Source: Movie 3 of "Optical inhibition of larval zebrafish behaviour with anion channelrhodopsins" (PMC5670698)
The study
The authors express the light-gated anion channels GtACR1 and GtACR2 in neurons of zebrafish embryos and larvae, and test how light delivery affects spontaneous coiling movements and the activity of spinal neurons.

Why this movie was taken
It is part of the calcium imaging of the spinal cord, done as a check independent of the behaviour tests. The fish is GAL4s1020t, UAS:GtACR1(-eYFP), elavl3:GCaMP6f. GCaMP6f, a calcium sensor that is brighter when calcium rises, is expressed broadly in neurons; GtACR1-eYFP, driven in ventral spinal neurons, labels membrane and puncta. The text cites the movie for a more dorsal plane, where cells do not express GtACR1-eYFP. Single greyscale panel, two-photon (920 nm), dorsal view of the trunk, anterior left. One frame per second, clock 0 to 179 s; no scale bar. Blue LED light is on from 60 to 120 s and can bleed through into the detector. The related figure uses an embryo of about 24 h; age is not stated for this movie. The methods mention mivacurium to limit motion; whether it was used or fully effective here is unclear.

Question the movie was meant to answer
How do GCaMP6f fluorescence and body movement compare before, during and after the blue light?

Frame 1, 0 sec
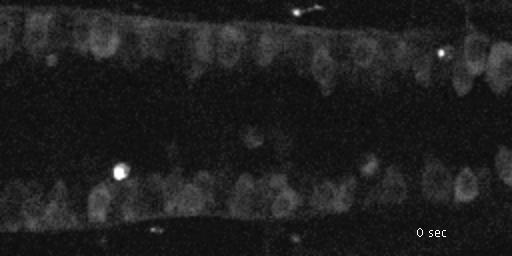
The frame shows two columns of differentiated spinal neurons, the left and right sides of the cord. Between them lies a wide, dim medial territory, probably occupied by progenitors and young cells that do not yet express elavl3:GCaMP6f. Many somata appear as dim rings because the sensor fills the cytoplasm and is largely kept out of the nucleus.

In other work on young embryos, spontaneous coiling arises within the cord itself: pacemaker-like interneurons and motor neurons, coupled by gap junctions, fire together on one side, and the sides tend to alternate. Each burst admits calcium, which GCaMP6f would report as a flash shared by the active ipsilateral cells.

Blue light from 60 s will open GtACR1 chloride channels in ventral neurons, clamping their voltage near the chloride reversal potential and shunting excitation. The cells in this dorsal plane reportedly lack the channel, so any change in them would probably be indirect, through circuit connections or movement.

At 0 s, before light, neither column is collectively bright, consistent with low calcium between bursts, though one frame cannot establish a baseline. The intense compact body at the medial edge of one column is much smaller than the neighbouring somata. It may be a dying cell or a fluorescent aggregate, so its brightness alone is not evidence of firing.

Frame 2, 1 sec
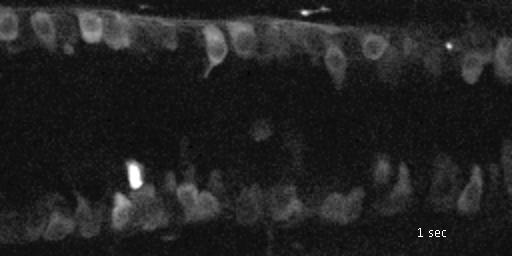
The trunk moves within this second, well before the blue light, so the shift is spontaneous. It probably reflects a weak coil in which motor neurons still drive muscle, meaning any paralysis is incomplete. Both columns slide along the body axis and the cord tilts slightly. The compact bright body looks stretched, most likely because the tissue moved during the scan.

Several neurons, especially in the anterior half of one column, now show brighter cytoplasmic rings, and a faint fibre tract appears along that column's lateral edge. A one-sided calcium rise during a coil would do this. However, a neuron with a medially directed process has also come into view, and some cells opposite are sharper and brighter too, so the plane has probably shifted onto different cells or parts of cells. Movement is clear, but a shared calcium burst is only possible; brightness that decays after the cord settles would support it.

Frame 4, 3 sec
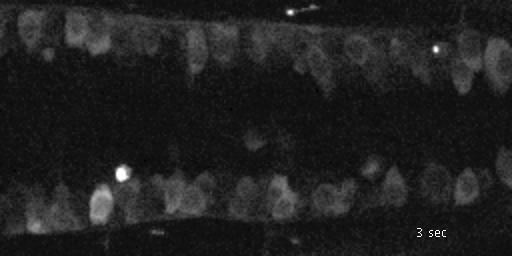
The cord has come to rest, and calcium is probably falling in neurons that took part in the burst. The tissue moves mainly between 1 and 2 s, then holds nearly still to 3 s. During that still second, many cells in the column that brightened first fade, including the neuron with the medial process, and its lateral fibre tract dims too. Decay over about a second fits calcium being pumped out and GCaMP6f releasing it. This strengthens the case for a real calcium burst around the movement, although a slight drift in depth may contribute, since that process also shortens.

The opposite column also has a fibre tract and a lateral cell that are bright at 2 s and dimmer at 3 s, hinting at later activity on that side. One neuron beside the compact body stays bright, perhaps from slower calcium clearance or more sensor. The compact body is round again, confirming that its stretch came from motion.

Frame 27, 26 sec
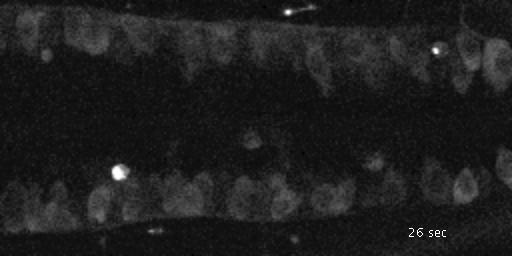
The spinal circuit keeps firing in bursts before the light, each tied to a brief jerk of the trunk. The cord jerks at 5, 12 to 13 and 21 s and springs back to rest within a second or two. The neuron beside the compact body brightens with each jerk, peaking at 6, 13 and 21 to 22 s with smaller peaks each time, then fades over several seconds while the cord holds nearly still. A cell just caudal to the compact body follows the same course, and the opposite neuron with the medial process flashes with the first two jerks.

The jerks also carry cells through the focal plane, so part of each peak is probably a depth change. The decays are harder to explain that way. From 7 to 11 s the active neuron loses more than a third of its signal in an almost fixed position, whereas a neuron much farther caudal in the same column stays steadily bright throughout. This fits calcium being pumped out after real bursts, and the slow fall in the neuron beside the compact body probably combines clearance with slow sensor release. At 23 to 26 s the cord is still and the active cells are dim, so the circuit is probably between bursts.

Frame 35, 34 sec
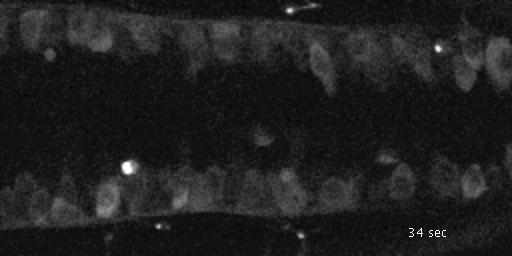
The embryo makes two brief spontaneous movements before the light, with the cord springing back to rest between them, so the circuit that drives muscle is probably still firing in bursts. The tissue is still at 26 and 27 s, distorts at 29 s, is recoiling at 30 s and is back in place by 31 s. A second, caudal shift is evident at 34 s.

At rest (26, 27, 31 and 33 s) the same cell profiles return at similar dim levels, which gives a usable baseline. The 29 s movement leaves no obvious calcium afterglow by 31 s in these neurons.

At 34 s the neuron beside the compact body and a small cell just caudal to it brighten by more than half. So does an opposite neuron with a medial process, which lies well caudal to the one that flashed at 1 and 13 s; that earlier neuron stays dim. A calcium burst recruiting some cells on both sides could do this, but newly sharp cell profiles show that the focal plane changed too. Decay while the cord holds that position would favour calcium.

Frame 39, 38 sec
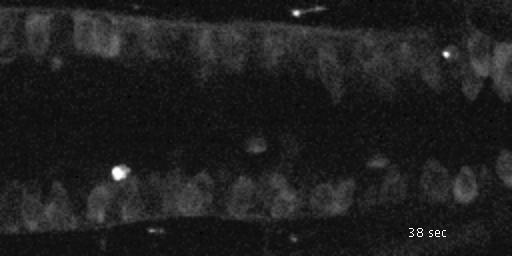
The embryo makes another brief spontaneous movement before the light, so drive to its muscles has not stopped. By 35 s the column beside the compact body slides rostrally, then both columns hold nearly still to 37 s. At 38 s the opposite column shifts caudally and toward the midline, while the compact body's side barely moves. The cord may be bending or shearing under a one-sided contraction, or it may have moved partway through the scan.

The still period offers the test I wanted. The neuron beside the compact body and the more caudal opposite neuron with a medial process both fade in steps from 34 to 37 s, mostly in the first two seconds. This resembles calcium clearance and GCaMP6f decay after a burst. The first step coincides with the slide, and the first neuron's outline changes, so depth contributes to it. The fall continues once the cord is still, however, and the far-caudal neuron keeps a constant brightness, so real activity at 34 s is the better reading. At 38 s, the anterior neurons that look brighter opposite are moving too, so they are not clear evidence of firing.

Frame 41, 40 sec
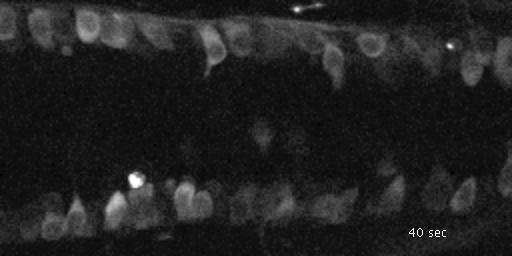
The cord moves again before the light, one side after the other, and neurons on both sides brighten. By 39 s the column opposite the compact body has sprung back from the midline while the compact body's side has moved little. By 40 s that side shifts caudally and laterally. Alternating left and right muscle contractions could do this, but so could a single bend and its recoil.

By 40 s the neuron beside the compact body, another cell just caudal to it, several anterior neurons opposite and two neurons there with medial processes are brighter, and the opposite lateral fibre tract reappears. The first neuron already brightens at 39 s, before its column's main shift, and its immediate neighbour stays dim then. This favours calcium entry in selected cells. Rings and processes also sharpen across the opposite column much as at 1 s, so that side has probably returned to a similar depth, which exaggerates the gain there. The matching pattern of bright cells at 1 and 40 s suggests that the same bilateral group fires with each strong movement, although depth remains part of the change.

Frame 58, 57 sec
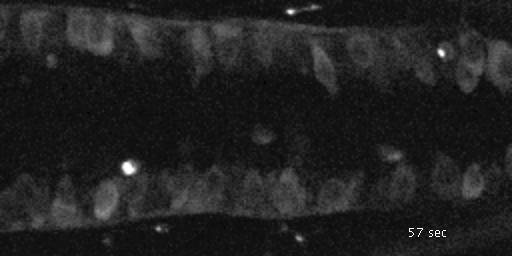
The burst reaches its height and the embryo then enters its longest quiet spell so far, during which calcium drains from the active neurons. At 41 s the cord springs from a lateral to a medial displacement on the compact body's side, and the neuron beside the compact body and a cell caudal to it reach their brightest level yet. Another cell midway along that column flashes too. The cord is back by 43 s and stays almost fixed to 55 s. In that steady position the neuron beside the compact body keeps its outline but falls sharply from 43 to 46 s, then fades slowly to 54 s. The cell just caudal to the compact body dims too, while the far-caudal neuron does not change. This selective decay is the best evidence yet for real activity, and its slow tail probably reflects calcium clearance after a burst.

Movement restarts at 56 s, when the opposite column shifts caudally, and by 57 s the compact body's side has shifted as well. The neuron beside the compact body, both opposite neurons with medial processes and others on both sides brighten modestly. A new burst is possible, but the compact body looks smaller, so depth has probably changed. Light is still off, so this renewed movement is spontaneous.

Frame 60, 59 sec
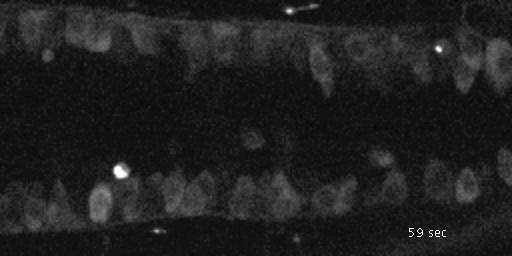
The spinal circuit is probably firing again just before the light, because selected neurons on both sides gain calcium signal while the cord is almost still. From 57 to 58 s, the neuron beside the compact body, a small cell caudal to it and the more caudal opposite neuron with a medial process all brighten. The far-caudal neuron, many neighbours and the compact body change little. This makes the burst I called possible at 57 s more likely, although slight changes in some cell outlines mean depth is not perfectly constant.

By 59 s the compact body's column slides rostrally, somewhat farther than the opposite column, as the trunk relaxes. The neuron with the medial process dims while the one beside the compact body stays fairly bright. Different clearance rates could explain this, but cell profiles have changed too. The embryo therefore enters the light period active rather than at rest, and some dimming after 60 s could be ordinary calcium decay.

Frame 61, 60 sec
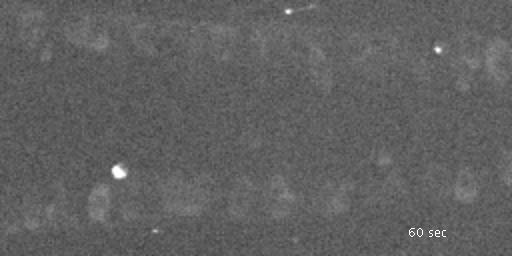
Blue light should now be opening GtACR1 in the ventral neurons within milliseconds, adding a chloride conductance that shunts their excitation. That step is inferred, because the dorsal cells in view reportedly lack the channel. LED light leaking into the detector lifts the whole field, including the unlabelled midline.

Almost every soma now stands out less, including dim cells and the far-caudal neuron that had changed little earlier. Such a uniform, one-second loss is probably mostly optical, so it cannot be read as silencing. The neuron beside the compact body fades strongly too, and ordinary decay after the 57 to 59 s burst may contribute. No strong shared calcium flash appears at light onset, though a modest one could be masked.

The cord has not fully stopped: the compact body's side slides slightly farther rostrally while the opposite side barely moves, which may be the end of the earlier recoil. Movement over the next seconds will be a better test of reduced muscle drive.

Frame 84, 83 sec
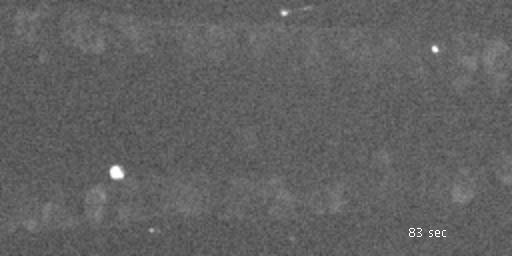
The circuit that moves the trunk appears to be suppressed under blue light. Both columns only creep slightly rostrally from 60 to 83 s, and no frame shows a jerk, although one came every 4 to 15 s or so before the light. The stillness also outlasts the quiet spell of 43 to 55 s. GtACR1 probably shunts ventral neurons, including motor neurons, so bursts no longer drive muscle, though a chance pause cannot yet be excluded.

The neuron beside the compact body keeps fading to about 72 s, and the opposite neurons with medial processes lose their clear outlines. Before the light, between bursts, the first neuron was as bright as the far-caudal neuron; from 70 to 80 s it stands out only about two thirds as much. Leaked light affects both cells alike, so this points to calcium clearing without a new burst, plus some depth drift.

Activity in this dorsal plane is not abolished, however. At 83 s the neuron beside the compact body and one anterior neuron opposite brighten suddenly within a single scan, with no jerk and no shift of the cord. A one-frame onset in two separated cells while their neighbours stay unchanged fits brief calcium entry in cells reported to lack the channel better than a slow focal drift.

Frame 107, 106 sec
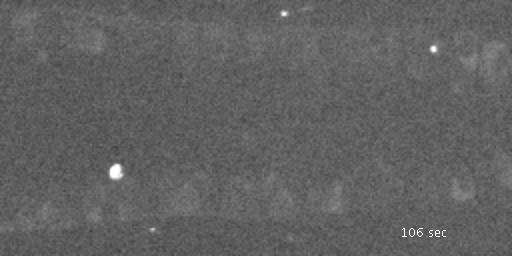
The trunk's motor circuit stays suppressed. The cord hardly moves from 83 to 106 s, so 46 s of light have passed without a jerk in any frame, against a longest pre-light lull of about 13 s. A chance pause is now less likely, and sustained chloride shunting of ventral neurons, probably including motor neurons, fits better.

The neuron beside the compact body shows its whole ring at 84 s, fades by 86 to 87 s to its earlier faint level and does not brighten again. The anterior opposite neuron that flashed with it is also dim again. The far-caudal neuron keeps its brightness. This rise and selective fall in a nearly still cord supports a small calcium event at 83 s, cleared over about three seconds, in cells reported to lack the channel. The dorsal cells were therefore probably not fully silenced, but no comparable rise follows, and nothing like the shared pre-light bursts is seen.

Slow depth drift continues meanwhile: the far-caudal ring opens into a cup, and the compact body's outline becomes notched.

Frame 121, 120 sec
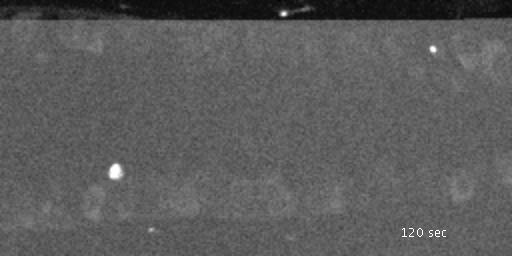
The trunk's motor circuit stays suppressed to the end of the light. Both columns hold almost fixed from 106 to 120 s, so no frame shows a jerk during the full minute of light. This fits sustained chloride shunting of ventral neurons better than a chance pause.

Isolated dorsal activity continues. At 117 s the neuron beside the compact body brightens abruptly as a complete ring and is nearly back to its faint level by 118 to 119 s. At 119 s the anterior opposite neuron that flashed at 83 s brightens in the same way. The cord is still and the neighbours do not change, so brief calcium entry in single cells is likelier than a depth change. Neither event is rebound, because both precede light-off and neither moves the trunk.

The LED appears to switch off near the end of the 120 s scan. In the last strip, at the lateral edge of the opposite column, the background drops abruptly and a thin process stands out again. That switch is far too fast for GCaMP6f, confirming that much of the contrast lost at 60 s was optical. It also shows that the opposite edge is scanned last. GtACR1 in other work closes within tens to hundreds of milliseconds (PMC6051594), so shunting should only now be ending.

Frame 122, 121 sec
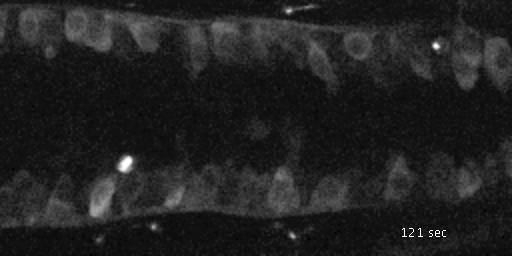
The trunk moves again within about a second of the light ending, the first clear jerk sampled since light onset. The compact body shifts caudally and medially and looks stretched obliquely, while the opposite column moves less, so the cord is bending or shifting during the scan. GtACR1 has probably closed, removing the chloride shunt and letting ventral neurons, probably including motor neurons, drive muscle again. The speed of recovery suggests that the circuit was held back reversibly, perhaps with the upstream rhythm intact. A rebound burst is possible, but one movement cannot separate it from an ordinary coil.

The neuron beside the compact body and a small cell caudal to it stand out above their neighbours, as in the suspected pre-light bursts, which favours calcium entry during this movement. The general return of rings and tracts in both columns is mostly loss of leaked light, and the movement may also have changed depth. Decay in those two cells once the cord settles would be the test.

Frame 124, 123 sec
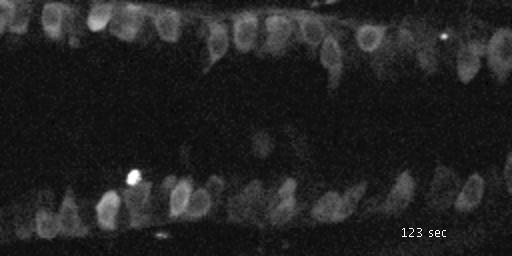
The motor circuit appears fully released from suppression, because the trunk keeps moving 2 to 3 s after light-off instead of giving a single twitch. Both columns slide caudally, their rostral cells farther than their caudal ones, while the two sides move apart. The cord is therefore shortening along its axis and widening in this plane, probably as trunk muscle contracts, though tilt or a change in depth could contribute.

Calcium is probably high in some dorsal neurons. The one beside the compact body stays bright, the cell caudal to it grows from a sliver to a bright ring, and an anterior neuron opposite brightens strongly by 123 s, while the cell just between the first two stays dim. The leaked light had already gone by 121 s, so it cannot explain these gains. However, new cells appear and the lateral tract beside the compact body fades, so the focal plane has shifted. With the cord still moving, the decay test must wait, and rebound remains unproven.

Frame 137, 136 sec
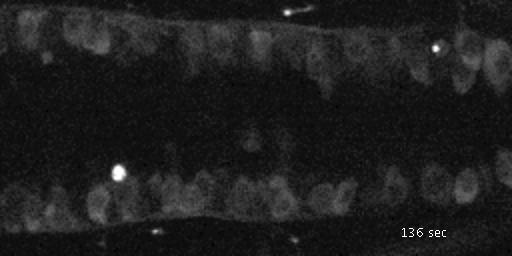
The dorsal neurons fire strongly as the trunk goes on moving after the light, and then clear that calcium. The cord springs back at 124 s, shifts caudally again at 125 to 126 s and is back near rest by 127 to 128 s. This makes about six seconds of almost continuous movement since 121 s, the longest run so far. The neuron beside the compact body, the cell caudal to it and another midway along that column are brightest at 124 to 125 s, and anterior neurons opposite peak at about the same time.

The decay test is now met. From 127 to 131 s, with the cord almost still, the neuron beside the compact body loses over a third of its signal and the cell caudal to it about half, while the far-caudal neuron stays constant. Depth shift alone cannot easily explain this, so calcium probably did rise in cells reported to lack GtACR1.

A separate jerk follows at 132 s. By 133 s the cell caudal to the compact body nearly doubles in brightness and the neuron beside the compact body rises too; both fade again over the next three seconds as the cord rests. This is probably another, weaker burst. The long run just after light-off fits a rebound or a release of held-back rhythm, but one episode cannot establish either. By 136 s both columns are dim again.

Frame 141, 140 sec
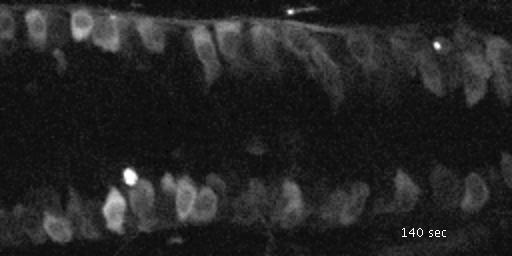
The spinal circuit probably fires another strong bilateral burst, now 18 to 20 s after light-off, as the trunk moves. After holding still and dim to 137 s, the column opposite the compact body is displaced caudally at 138 s, as its lateral fibre tract and the more caudal of its two neurons with medial processes brighten. The compact body's side follows, sliding caudally and laterally through 140 s, while the opposite side starts back. Because the opposite side is scanned last, a movement starting partway through the 138 s scan would show there first, so this order is weak evidence for one side leading.

The neuron beside the compact body brightens stepwise from 138 to 140 s, as do a cell caudal to it and anterior cells opposite, including the more rostral neuron with a medial process, while the far-caudal neuron does not brighten. This selective build-up favours calcium entry. However, blurred cells resolve into separate rings and the compact body's lateral tract disappears, so depth also shifts and inflates the gain.

Such a large episode so long after the light weakens the rebound reading: the light-off activity may have been an ordinary burst.

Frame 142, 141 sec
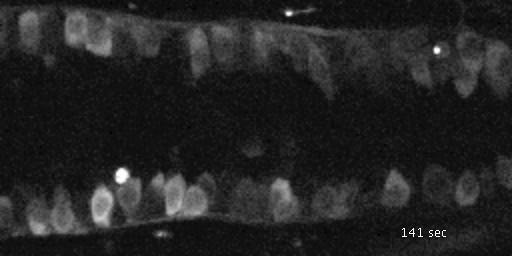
The trunk appears to be relaxing after its contraction while calcium stays high in selected dorsal neurons. Both columns slide back rostrally, the compact body's side farther, and that side also moves slightly toward the midline, so the cord is recovering from the caudal and lateral displacement at 140 s.

The neuron beside the compact body stays bright, and the cells just caudal to it brighten further. Their immediate neighbour has also risen, to about twice its resting level, so it seems to join strong bursts, but it remains clearly dimmer. Calcium that outlasts the peak of movement fits a burst still being cleared. Opposite, the brightest anterior neuron and the rostral neuron with a medial process have dimmed, perhaps because calcium there is already falling.

Depth has changed again, however: the lateral tract beside the compact body reappears, different rostral cells come into view, and the bright neuron now shows a clearer darker nucleus inside its cytoplasmic ring. The side difference is therefore only suggestive; stepwise fading once the cord rests would support a burst.

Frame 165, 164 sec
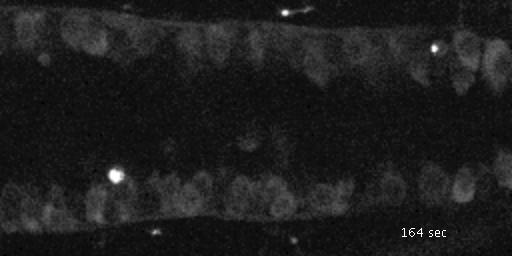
Calcium clears from the strong burst, and the spinal circuit then produces weaker ones. Cells on both sides fade sharply by 145 s with the cord nearly still, while the far-caudal neuron keeps its brightness, so the decay I hoped for supports a real burst at 138 to 141 s. Some of the first drop is probably a depth change, because several rings blur together as the cord settles.

At 147 s the opposite column jerks caudally and outward and is back a second later; the neuron beside the compact body rises only slightly, then keeps fading. At 153 s the opposite column jerks caudally and toward the midline, and the compact body's side shifts at 154 s. With this movement the neuron beside the compact body nearly doubles in brightness by 154 to 155 s, while the cell caudal to it and the opposite neurons with medial processes brighten more modestly. The cord is almost back in place at 155 s, yet the neuron is still bright and then fades over about five seconds. This fits a small burst shared by several cells and strongest in one, tied to a weak movement.

From 156 to 164 s the cord rests and the columns dim, an ordinary pause much shorter than the full minute of stillness under light.

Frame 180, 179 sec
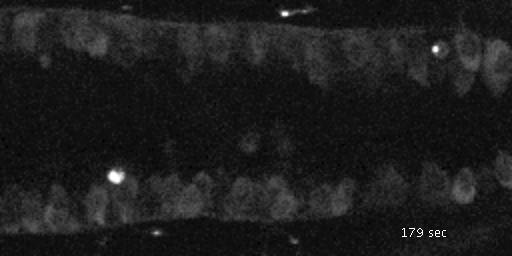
The motor circuit can still drive the trunk nearly a minute after light-off, but its bursts are now weak. At 165 s the opposite column jerks caudally and toward the midline and the compact body looks stretched. With the cord nearly back at rest, the neuron beside the compact body makes a small peak at 167 s and fades by 169 s, and the cell caudal to it brightens slightly. At 176 s the opposite column jerks again, its lateral tract and a few rostral cells brightening a little. The compact body's side barely moves until 177 s, when its neurons brighten faintly; by 179 s the cord is back in place and dim.

The side displaced first is again the one scanned last, as at 38, 138 and 153 s. A jerk starting mid-scan would produce this, so these leads are poor evidence for left-right alternation.

Overall, about eight bouts of movement come in the minute before light, none during it and about seven in the minute after, fitting reversible GtACR1 silencing. Shared dorsal calcium bursts disappear under light too, probably through lost circuit drive, while single cells still flash occasionally. Leaked light and depth changes make the dorsal result less certain than the movement.

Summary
In young zebrafish embryos, rostral pacemaker interneurons drive ipsilateral motor neurons through gap junctions, producing spontaneous coils (PMC8492062). Here the trunk jerks in about eight bouts in the minute before light (1–2, 5, 12–13, 21, 29–30, 34, 38–42 and 56–59 s). Selected dorsal neurons brighten with most bouts and then fade over several seconds while the cord is still, most clearly from 43 to 54 s, as expected when calcium enters during a burst and is then cleared. A far-caudal neuron in the same column stays steady, so focal drift is not the main cause of these decays.

From 60 to 120 s, both columns only creep, and no frame shows a jerk. GtACR1 probably opens chloride channels in ventral neurons, including motor neurons, and shunts the drive to muscle. Dorsal neurons, which reportedly lack the channel, show no shared burst, probably because the circuit no longer excites them, but single cells still flash at 83, 117 and 119 s.

Within about a second of light-off the trunk jerks and keeps moving to 126 s, with dorsal calcium highest at 124–125 s. Weaker activity comes at 132–133 s, a strong burst at 138–141 s, and smaller jerks at 147, 153–154, 165 and 176–177 s. Suppression is therefore reversible.

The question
The movie answers this for movement. Bouts recur every few seconds before light (longest pause about 13 s), none appears in 60 s of light, and about seven occur in the 59 s afterward. At one frame per second a very brief twitch could escape, but the earlier jerks did not.

GCaMP6f fluorescence follows the same pattern less securely. Shared bursts accompany jerks before light, are absent during it and return afterward. The neuron beside the compact body matches the far-caudal neuron in brightness at rest before light, falls to about two thirds of it by 70–80 s, and matches it again by 160–179 s, which suggests that its calcium fell below the usual resting level under light. Leaked light compresses contrast from 60 to 120 s, and depth may drift, so the size of the dorsal loss is uncertain. One embryo without a channel-negative control cannot by itself attribute the effect to GtACR1. In the study's companion behaviour movies, under green light, coiling stops in GtACR1 embryos and resumes afterward, but persists in embryos without the channel.

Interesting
1. Neighbouring neurons respond differently. The one beside the compact body flashes with nearly every jerk; its immediate neighbour rises clearly only in the strongest bursts, to about twice rest at 141 s; the far-caudal neuron does not respond. Recruitment may depend on cell type. In other work, dorsal sensory Rohon-Beard and DoLA cells lack the electrical depolarizations of the coiling network (PMC4179717). Moderate confidence; volumetric imaging with a calcium-insensitive red reference and subtype markers would test it.

2. Some calcium events need no movement. Under light, the neuron beside the compact body flashes at 83 and 117 s, and one anterior neuron opposite at 83 and 119 s, in a still cord. They may fire intrinsically or receive input that GtACR1 does not block. This also argues that their signal is not always caused by movement or sensory feedback from it. Moderate confidence; imaging a fully paralysed embryo with motor nerve recording would test it.

3. The longest run of movement, 121–126 s, begins almost as soon as the light ends. Rebound from chloride loading or release of a persisting rhythm is possible, but the strong episodes at 38–42 and 138–141 s show that ordinary bursts can be as bright. Low confidence in rebound; repeated pulses of varied duration, with channel-negative siblings, would show whether bursts lock to light-off.

